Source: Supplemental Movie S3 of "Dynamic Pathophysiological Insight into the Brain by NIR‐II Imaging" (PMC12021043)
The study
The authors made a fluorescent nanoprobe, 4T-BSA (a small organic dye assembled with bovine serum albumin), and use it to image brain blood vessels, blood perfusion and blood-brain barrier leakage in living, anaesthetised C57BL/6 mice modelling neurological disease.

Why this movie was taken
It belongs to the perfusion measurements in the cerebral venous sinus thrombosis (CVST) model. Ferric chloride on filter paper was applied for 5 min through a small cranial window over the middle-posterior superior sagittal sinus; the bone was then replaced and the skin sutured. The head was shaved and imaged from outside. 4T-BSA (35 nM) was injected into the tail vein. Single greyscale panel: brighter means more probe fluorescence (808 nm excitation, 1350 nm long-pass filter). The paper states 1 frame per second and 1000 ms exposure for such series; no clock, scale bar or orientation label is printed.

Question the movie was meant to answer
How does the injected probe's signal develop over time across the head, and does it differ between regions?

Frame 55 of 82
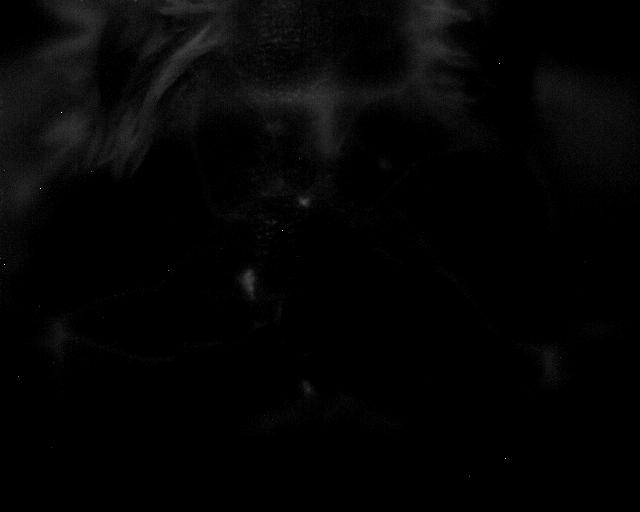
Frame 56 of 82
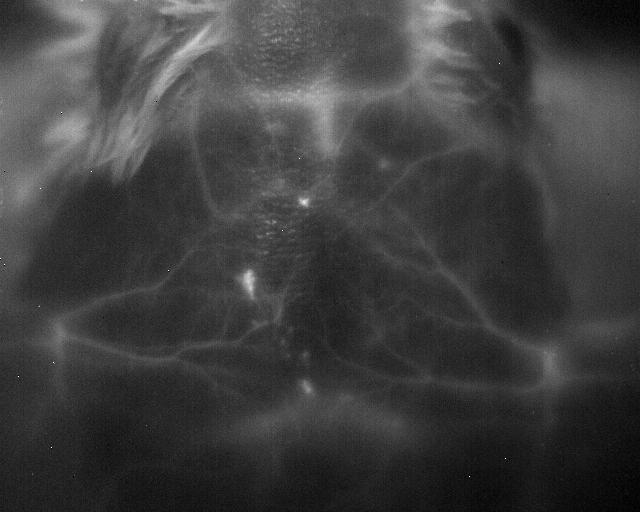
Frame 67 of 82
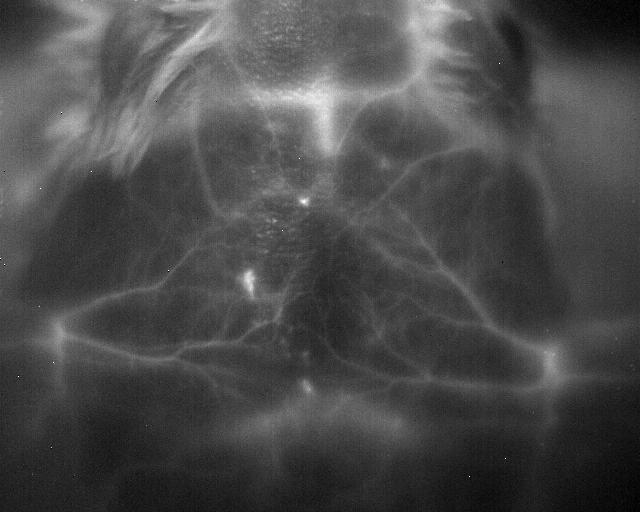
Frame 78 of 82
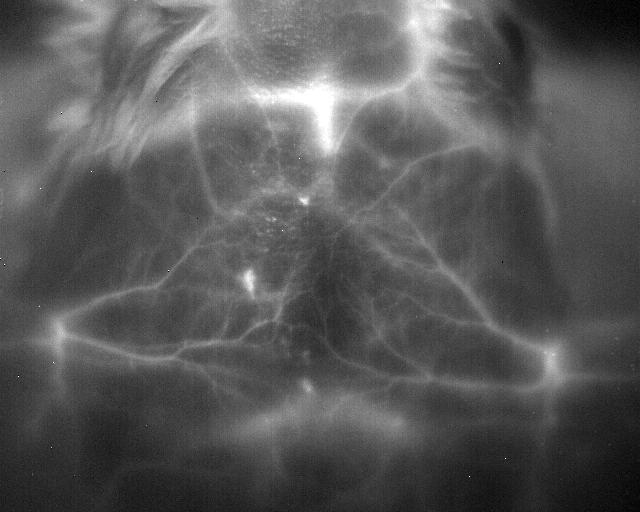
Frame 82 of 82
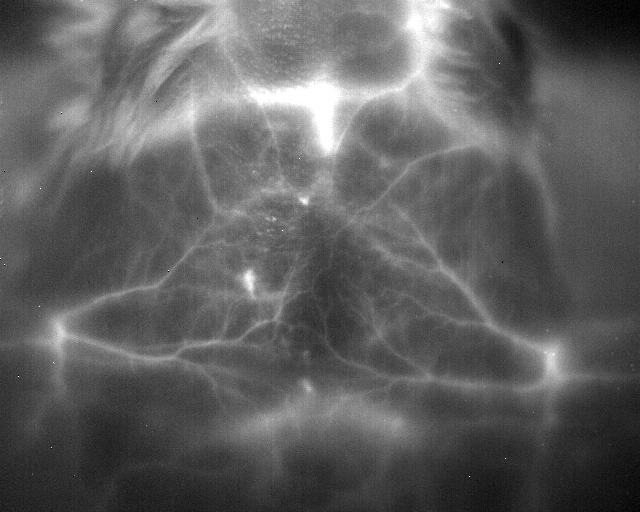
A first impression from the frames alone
The sagittal sinus keeps a fixed front end, and no trunk ever fills between the faint column and the frontal arc. Seen: the bright stem stops at the same point from its first appearance to frame 82. A fainter column continues for about a stem length and stops at a dark wedge, while vessels on both sides and the arc ahead brighten. The notes report that in the authors' arterial-stroke movie the same short stem continues as a dimmer, unbroken trunk. Inference: flow in the middle sinus is obstructed, with the stem behind it still exchanging blood with the junction. Alternatives: replaced bone, suture or wound shadowing a filled sinus.

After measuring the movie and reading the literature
Clotted mouse sinus shows no trunk midway
In the one mouse filmed after a clot was induced in the main vein along the top of the brain, the probe does not light up the middle of that vein during the movie, as the authors already report, while the sharp end of its bright segment also appears in one mouse without sinus surgery and so need not mark the clot's edge.

What could not be tested comes first: there is one ferric-chloride movie of one mouse, with no before-treatment recording, no sham movie and no histology of this animal. The cause of the gap is inferred.

The superior sagittal sinus is a large midline vein that normally shows through the scalp as a continuous trunk. Here a bright stem runs from the T-shaped vessels, a fainter column continues, and a dark wedge follows before the far arc.

The observation holds in this mouse. Frames 56-82 do not drift, the stem and column ends stay within about 2 px, and midline contrast in the wedge is negative in 4 of 4 time windows. A synthetic trunk at about 10-20% of stem contrast would have been found. In 1 of 1 arterial-stroke movies the same measure gives 24-57% before heavy saturation.

Several results count against the first reading. The stroke mouse is also nearly blank at first, 4%, and the sham dims near its fork at 6 s, so an early gap means little; persistence is what matters. The wedge brightens 1.6-fold against 1.8-fold in the flanks, and fine vessels cross it. The stem's sharp end recurs in the stroke mouse, whose sinus was not operated on, with the notch 85-93 px from the T against 73 px here. So a clot is not needed to explain it. Sham panels show at most a weak version, so I do not claim it is general.

Obstruction remains the best explanation, about 75%. Sham panels show an unbroken late trunk, and later frames show midline signal emerging over 10-30 min, so light can escape. Shadow from replaced bone and cement is the main rival. The attenuation measured would not hide a normal trunk, but stronger local shadow is possible, and the crossing vessels may lie above the cement. "Exchange with the junction" cannot be tested, because all regions rise together. Which end is the nose is uncertain: the authors label the T end anterior, opposite to the first reader, and photographs and outlines lean their way.

The finding is the paper's own: its text cites this movie for negligible signal at the thrombosis site, and Fig 4c,g plot it, with Figs 3f,i and 5f-h showing it again. Loss of sinus flow after ferric chloride plus thrombin is known in rats. What remains is a detection limit and a caution about the stem's end. Interest is low.

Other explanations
(a) Replaced bone, cement or wound shadow over a patent sinus: about 15%. For: static bright spots near the midline from frame 1 barely rise, consistent with wound or suture (inferred); the wedge rises at only 0.56-0.64 of the flank slope; the dark area, about 1.5 x 3.9 mm on my estimated scale, exceeds the stated 1.0 x 2.5 mm window. Against: 0.56-0.64 attenuation of a control-like trunk would leave about 0.14-0.34 of stem contrast, mostly detectable; fine vessels visible. Stronger shadow confined to the sinus is not excluded.
(b) Clot plus some shadow: probable as a component, not separable here.
(c) Slow filling or below display threshold without obstruction: about 8%. For: MCAO nearly blank early, sham dim near the fork at 6 s, and the later CVST series gains midline signal. Against: the gap persists while overall grey rises about 1.5-1.8x.
(d) Saturation, drift or splicing as cause of the gap: rejected.
(e) "Stem behind still exchanging blood with the junction": not testable. All vascular regions rise together (r about 1.0), with no visible direction.

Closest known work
Nearest: PMC12021043 (source, opened): same movie, same gap, same interpretation. Left as new: only a detection limit, and the note that the stem-end step also occurs in 1 of 1 MCAO movies.
PMC9627376 (opened, passages): rat SSS, FeCl3 plus thrombin; perfusion speckle falls, 520 to 91 PU without semi-ligation, stable in skull-window sham. Same effect; different species and method.
PMC11094183 (opened, passages): FeCl3 or AlCl3 on rat SSS with saline-strip sham; complete occlusion seen by MR for AlCl3, while FeCl3 artefacts prevented assessing occlusion. Same model, different readout.
PMC6273024 (opened, passages): through-scalp NIR imaging of cerebral thrombi in septic mice; no sinus FeCl3.
PMC11905272 (search result only): laser speckle of SSS flow in rat sinus thrombosis.

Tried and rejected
Drift (none in frames 56-82); display change (confirmed at 55/56, does not create the gap); saturation (stem and T late, not the gap); shifted straight trunk at x 300-360 (none: best line 1.5-3.2 at the window edge, within the off-midline spread); filling delays between regions (none resolvable); shadow estimate by regression (slope 0.56-0.64 plus offset 6-9, cannot separate shadow from low vascular volume). Sham figures checked for the stem step: only a weak equivalent by eye, which lowered my confidence. Searches in checks gave nothing closer.

